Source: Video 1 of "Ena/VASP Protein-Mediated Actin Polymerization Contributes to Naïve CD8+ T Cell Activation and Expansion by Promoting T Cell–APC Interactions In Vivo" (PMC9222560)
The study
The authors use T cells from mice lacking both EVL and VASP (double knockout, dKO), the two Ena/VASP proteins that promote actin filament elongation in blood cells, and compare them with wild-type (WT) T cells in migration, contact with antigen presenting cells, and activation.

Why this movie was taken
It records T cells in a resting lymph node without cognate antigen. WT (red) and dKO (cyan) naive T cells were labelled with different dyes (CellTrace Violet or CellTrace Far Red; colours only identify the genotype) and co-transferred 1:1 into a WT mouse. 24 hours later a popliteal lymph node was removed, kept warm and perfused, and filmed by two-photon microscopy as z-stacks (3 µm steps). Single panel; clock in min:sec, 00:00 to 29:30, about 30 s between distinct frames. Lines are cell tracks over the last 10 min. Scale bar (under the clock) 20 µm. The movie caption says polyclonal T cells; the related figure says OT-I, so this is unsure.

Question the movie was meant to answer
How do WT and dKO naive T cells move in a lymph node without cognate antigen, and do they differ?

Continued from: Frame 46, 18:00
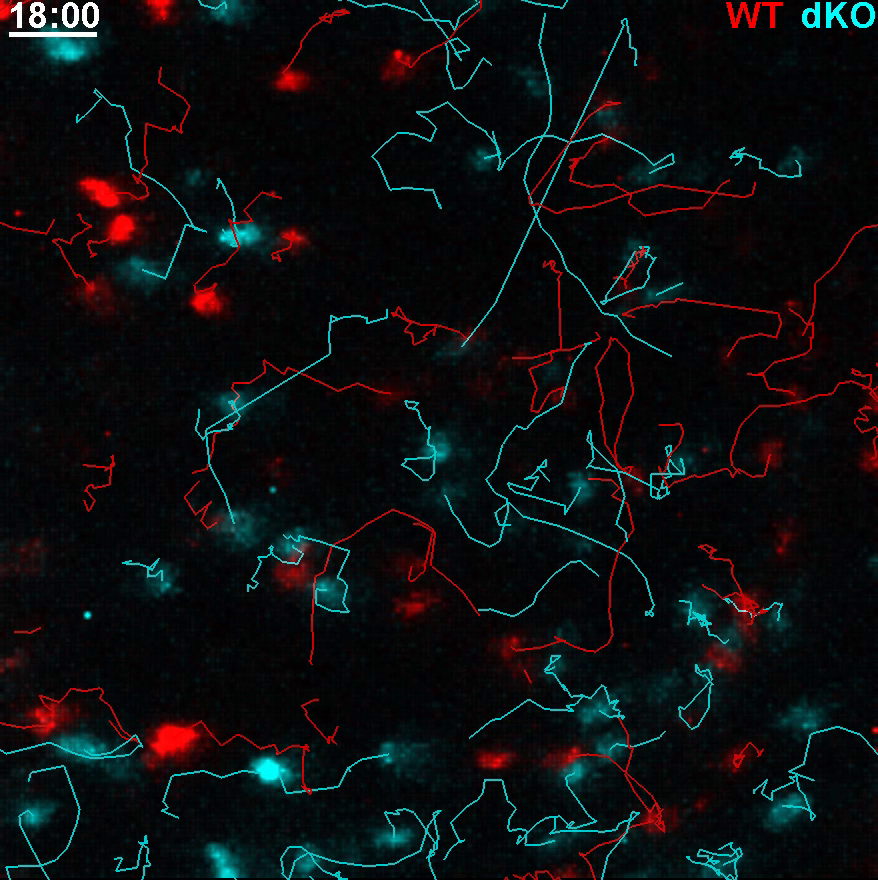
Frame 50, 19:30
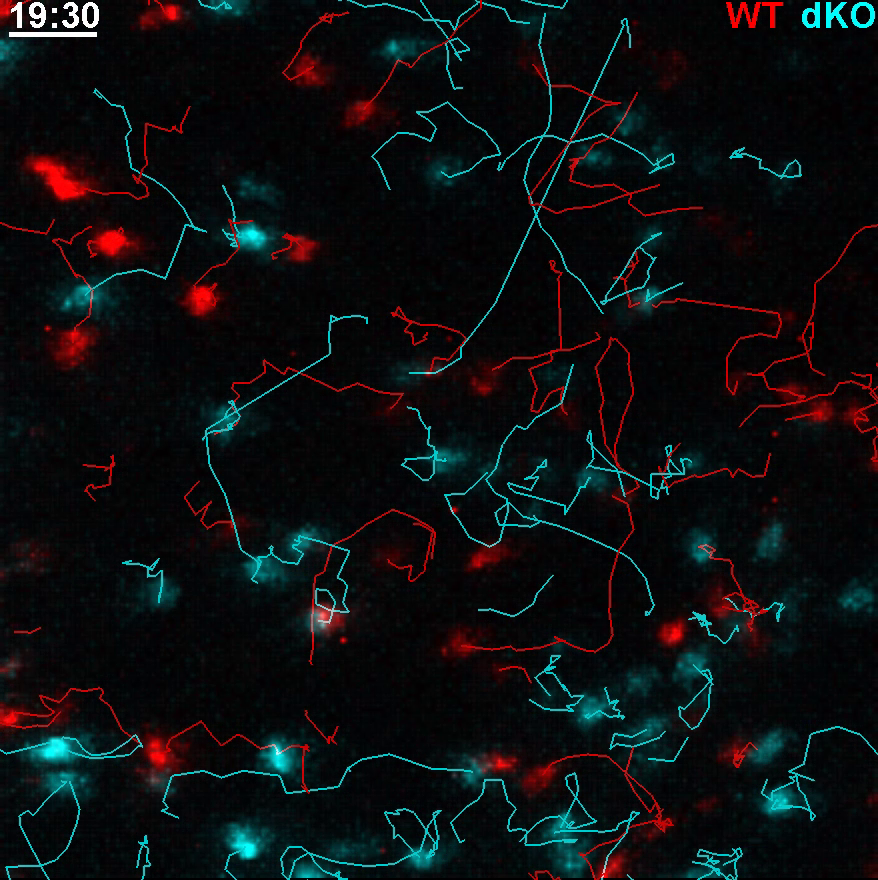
Cells of both genotypes keep searching, and the upper-left group shows neighbours choosing independently when to move. The leading WT cell stretches out and advances about 10 µm while its bright WT neighbour barely shifts, so their gap nearly doubles, from about 10 to 18 µm. Having passed each other, the two are now moving independently. Below them a WT cell moves about 13 µm and a dKO cell travels a similar distance to take up the space it left. The dKO cell may be following a shared path or contacting it, but it keeps pace. Nearby cells of both genotypes stay nearly still.

A dKO cell in the lower left runs about 17 µm and reaches a slow WT cell; a mid-field WT cell moves steadily about 19 µm. These similar bursts again suggest that formins and Arp2/3 can support protrusion without EVL and VASP.

Left of centre, a WT and a dKO cell now overlap, either in new contact or at different depths.

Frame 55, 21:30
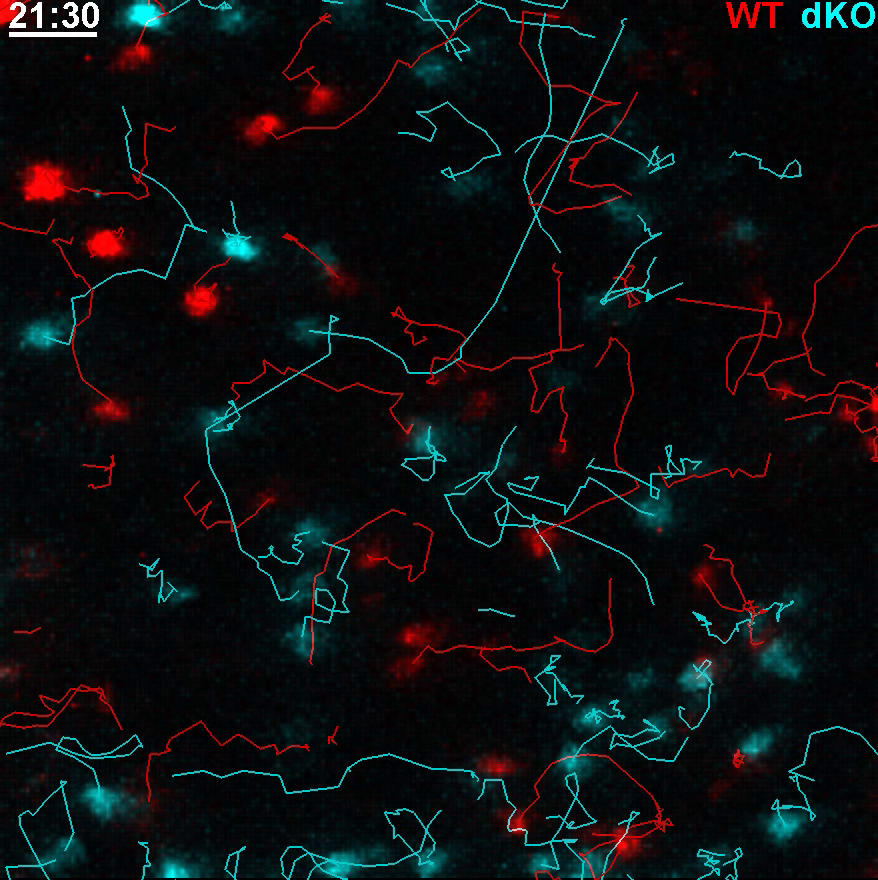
The naive T cells still search by brief meetings and separate runs, and the latest WT–dKO followers have split. In the upper left, the dKO cell trailed the WT cell briefly, then turned off to the opposite side, while the WT cell moved about 17 µm in 2 min. This favours a loosely shared path over contact. The WT–dKO overlap left of centre also broke up: the WT cell left within about 30 s and came alongside another WT cell.

The best runs are well matched: one WT cell near the top moved about 23 µm, and a dim dKO cell below the upper-left group about 25 µm. Another dim dKO cell ran about 22 µm to catch a moving WT cell, and they now touch or overlap in depth.

The leading bright WT cell rounded up and nearly stopped, probably as its front collapsed. Its WT neighbours and a bright dKO cell also barely move, so pausing occurs in both genotypes.

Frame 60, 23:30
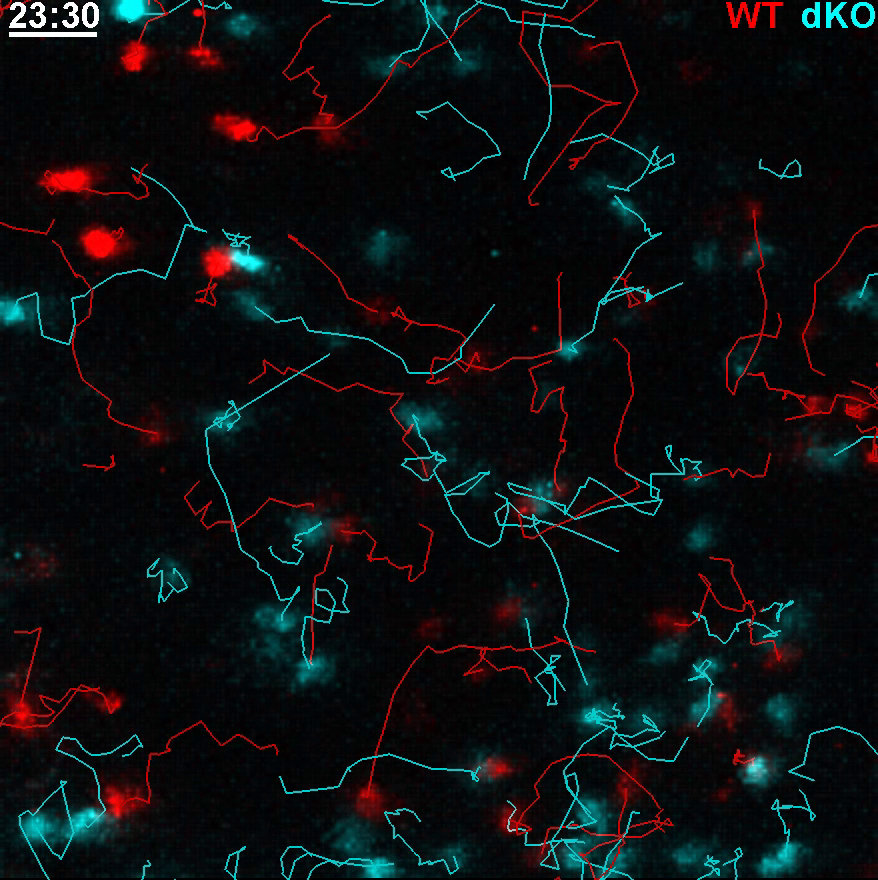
Paused naive T cells are restarting independently, so the earlier stillness was not lasting arrest. In the upper left, one slow WT cell stretches, moves about 10 µm and ends against the bright dKO cell, while a dim dKO cell approaches them by about 13 µm. This contact is new, and touching or depth overlap is unresolved. The leading WT cell re-elongates and backs up about 6 µm, probably after rebuilding its front toward its former rear; its bright WT neighbour remains slow.

The close WT cells near the lower centre part in different directions, one by about 30 µm and the other about 20 µm in 2 min, again favouring passing contact. The dim dKO cell that had caught a moving WT cell trails it for about a minute, then dims and probably reappears about 11 µm to one side, so this meeting was also brief.

The longest run here is WT, but dKO cells come close: a dim one in the upper centre covers about 23 µm and another, right of mid-field, about 25 µm. Top pace is therefore about 15 µm/min for WT and 12 µm/min for dKO, too small a gap in a few cells to show a deficit without EVL and VASP.

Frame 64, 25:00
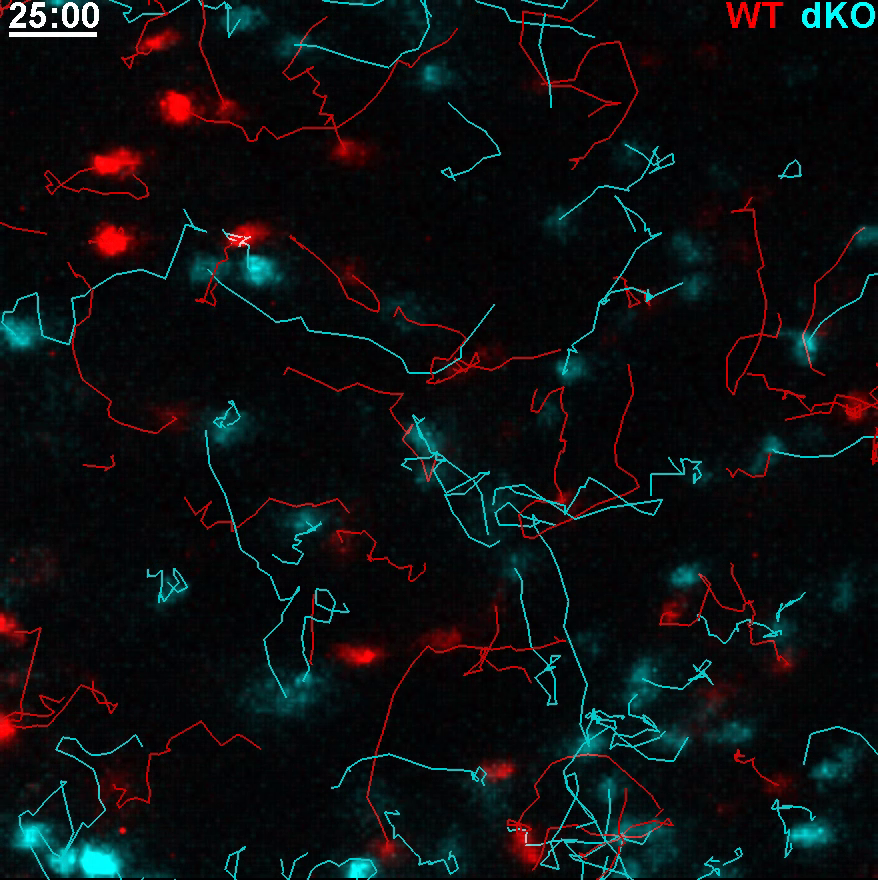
Naive T cells can crawl around a neighbour without leaving it. In the upper left, the WT cell that had ended against the bright dKO cell stays alongside for about 30 s, then elongates and moves about 9 µm around it, yet the two still lie side by side about 8 µm apart. The dKO cell shifts only about 3 µm, and a dim dKO cell runs about 12 µm into the space the WT cell left. Contact or depth overlap has thus lasted about 1.5 min; the WT cell is still crawling, so it does not look like antigen-driven arrest.

The uppermost bright WT cell there becomes two-lobed, then rounds up about 13 µm further on. Its front probably advanced before myosin II pulled the rear in, although movement during the z-stack could split its image. The bright WT cell below doubles back about 11 µm, while its neighbour stays slow.

Clear dKO runs on the right reach 13–16 µm, and a dim one elsewhere about 17 µm, against about 11–18 µm for WT runs. The genotypes are evenly matched here, consistent with protrusion without EVL and VASP being adequate.

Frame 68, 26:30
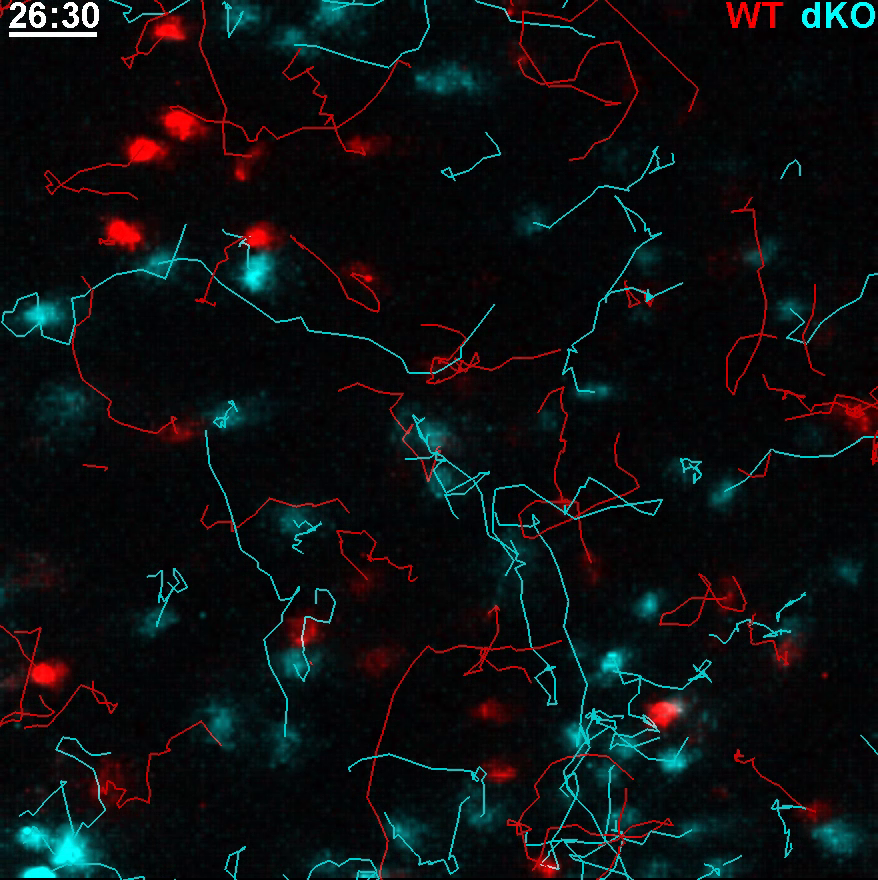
In the upper left, one meeting is outlasting the usual brief ones. The WT cell rounds up and shifts only about 3 µm beside the nearly stationary bright dKO cell, making about 3 min of closeness. That is still far short of the hours-long arrest known for antigen recognition (PMC6743022), and both cells may simply have lost a productive front. The dim dKO cell next to them crawls on by about 10 µm, so the local tissue does not stop everyone.

Nearby, the two bright WT cells approach each other, from about 19 to 10 µm apart, mainly because one advances about 7 µm. A dimmer WT cell runs about 13 µm away from them.

Elsewhere, a dKO cell on the right covers about 16 µm, against about 14–17 µm for the best clear WT runs. Burst speed thus remains similar without EVL and VASP, probably through formins and Arp2/3.

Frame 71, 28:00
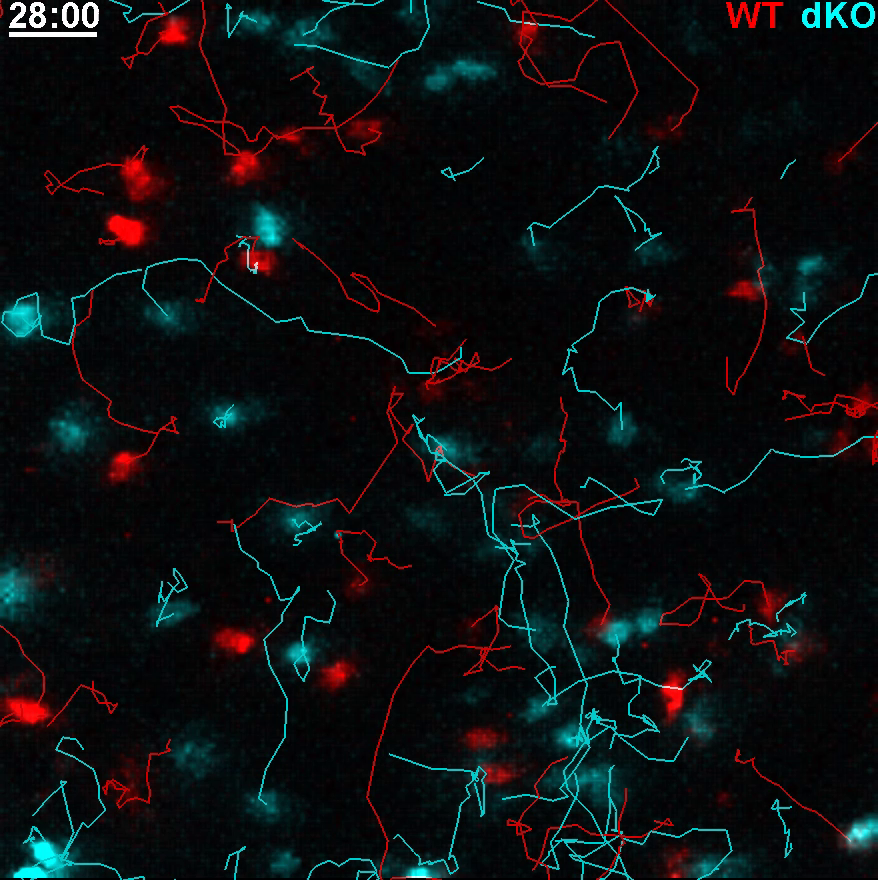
The lingering upper-left WT–dKO contact is moving again, but has not ended. The bright dKO cell crawls about 11 µm past the WT cell, which shifts about 6 µm the other way, so the two swap sides. Midway the dKO signal lies on both sides of the WT cell, so it probably squeezed around it, or passed above or below it in depth. They remain adjacent after about 4.5 min, but their mobility argues against a fixed synapse-like arrest.

Nearby, the two bright WT cells separate from about 10 to 24 µm, mainly because one runs roughly 17 µm into space a dimmer WT cell has just left. Their approach was therefore brief. The dim dKO cell turns and moves about 12 µm.

Lower down, a WT cell leaves a nearly stationary dKO cell by about 16 µm, while a dim dKO cell below them runs about 16 µm in a nearly straight line. The best dKO and WT runs are thus almost equal here, again without sign of a burst-speed deficit when EVL and VASP are missing.

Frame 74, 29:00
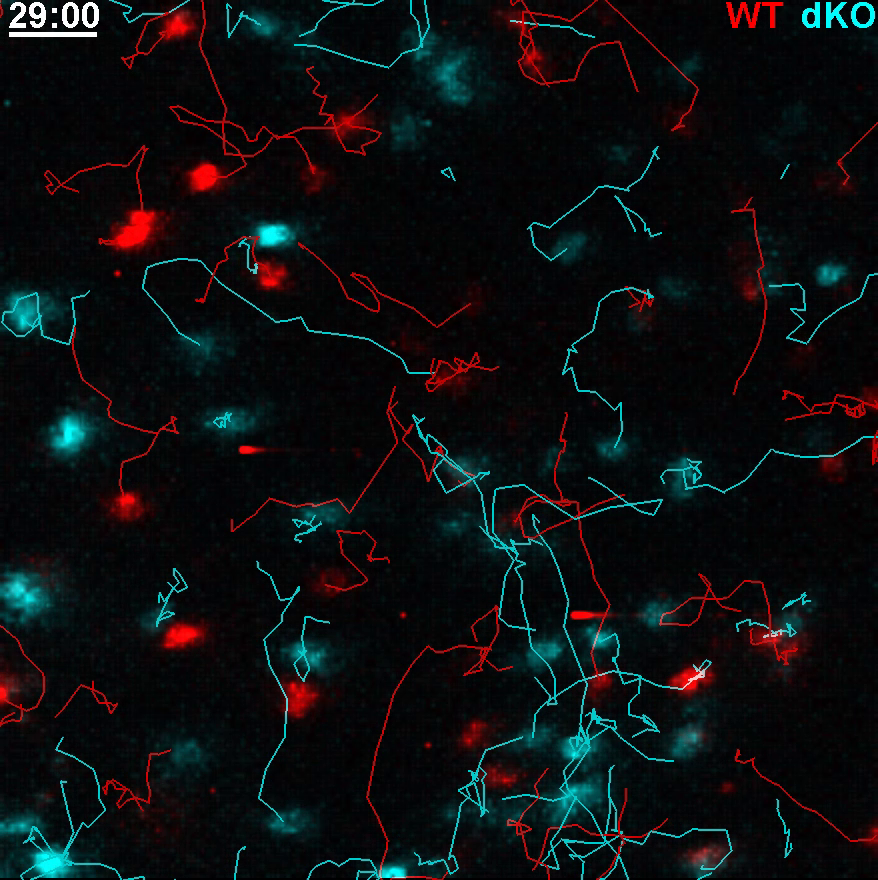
Naive T cells of both genotypes are still searching at similar speeds at the end of the recording. In one minute, a dim dKO cell in the upper left runs about 11 µm. A WT cell in the lower left, still moving away from its former dKO neighbour, covers about 12 µm and ends against another dKO cell. As it leaves, a different WT cell moves about 10 µm to lie beside that first dKO cell, so slow cells gain and lose neighbours as others pass.

In the upper left, one bright WT cell comes down about 9 µm against its slow WT neighbour, while another turns back about 10 µm. The lingering WT–dKO pair remains close after about 5.5 min, but both cells drift only a few micrometres and their bodies look slightly further apart. This supports weak or chance proximity over a synapse.

Two thin WT-channel streaks are probably scan artefacts, not arriving cells. Overall, these tracks suggest that Arp2/3 and formins probably support antigen-free crawling without EVL and VASP, though a modest difference in average speed cannot be excluded.

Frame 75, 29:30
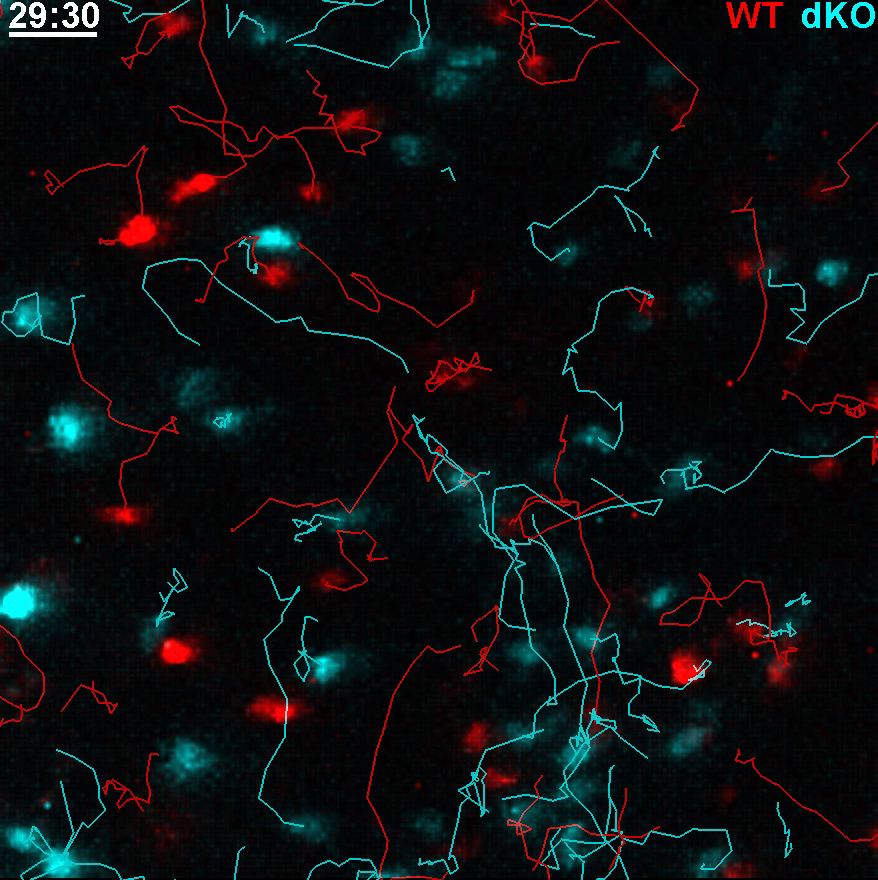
Naive T cells of both genotypes are still remodelling their shape and leaving neighbours as the recording ends. In the lower left, the WT cell that had come up against a dKO cell stretches sideways, and each shifts about 5 µm, widening their gap from about 10 to 14 µm. This is again a brief encounter rather than arrest. A nearby bright WT cell rounds up while another bright WT cell in the upper left elongates, probably as fronts collapse and re-form. The dim dKO runner below the upper-left group probably moves another 9 µm or so in 30 s, up to a slow dKO cell.

The lingering WT–dKO pair stays close after about 6 min; the slight widening I noted has reversed, so it was not real separation. The two WT-channel streaks have vanished, supporting artefact.

EVL and VASP are thus dispensable for polarising, turning and fast bursts here, probably because Arp2/3 and formins suffice. Equal average speed would need all tracks measured.

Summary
Naive T cells search the lymph node by amoeboid crawling. An actin-rich front probably pulls each cell along stroma while myosin II retracts the rear, and turns follow when the front collapses and re-forms. At 00:00 WT and dKO cells were intermingled, so both had reached the node. By 02:30 both genotypes alternated runs, pauses and reversals. From about 06:00 one dKO cell ran with few stops, reaching nearly 90 µm net by 16:30 before its track ended near the upper edge by 18:00. WT cells also made long runs, one covering about 30 µm in the 2 min to 23:30, when two dKO cells covered 23–25 µm. Most meetings were brief: two WT cells parted by 13:30, and a WT and a dKO cell split by 15:00 after sharing a route. A bright WT cell rounded and repolarised at 16:30, then crawled on by 18:00. One WT–dKO pair stayed close for about 6 min until 29:30 but kept shifting and swapped sides at 28:00, so no stable arrest was evident.

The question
The movie gives a fairly clear answer for this volume. Both genotypes show stop-and-go crawling, turns and fast bursts, and the best runs of each are similar in most intervals. Over all cells that could be followed for about 5 min (some 65–105 fragments per genotype), mean projected speed was about 4–5 µm/min for WT and 4.5–6 µm/min for dKO, depending on how positions were linked, and dKO was never lower. Net displacement after 6 min was about 13 and 12 µm. EVL and VASP are therefore not required for antigen-free crawling here. Formins probably matter more: T cells lacking FMNL1 or mDia1 migrate less efficiently in vivo (PMC11486666); Arp2/3 probably helps. The slight dKO excess should not be read as a gain, since dKO cells are crowded and easily swapped. Depth is projected, a slow shared drift of perhaps 0.5 µm/min cannot be excluded, and this is one node. In the study's antigen movie, by contrast, some WT OT-I cells stay coiled beside pulsed dendritic cells for about half an hour. Tracking in 3D in several mice would settle any modest difference.

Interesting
1. WT and dKO tracks bundle along one corridor, from mid-field down toward the crowded patch (25:00, 29:30). Cells could share a stromal path that guides them without EVL and VASP. Confidence is moderate to low, because projected tracks may lie at different depths. Imaging labelled fibroblastic reticular cells and comparing 3D track alignment with the network would test it.

2. Several tracks radiate from single points, near the lower edge (25:00) and around bright dKO cells in the lower left corner (29:30). Cells could be repeatedly probing outward and returning to a local attraction, such as a dendritic cell. Confidence is low, since swapped identities among crowded cells would look the same. Sparser labelling, faster stacks and a CD11c reporter would distinguish these.

3. The upper-left WT–dKO pair stayed close for about 6 min, outlasting most meetings. Chance is enough to explain it: WT and dKO cells came within 9 µm for 4 min or more about as often (23 times) as when one genotype's tracks were shifted in time (18–24 times). Confidence that a special bond exists is therefore low. Contacts measured in 3D, with and without LFA-1 blocked, would test weak adhesion.

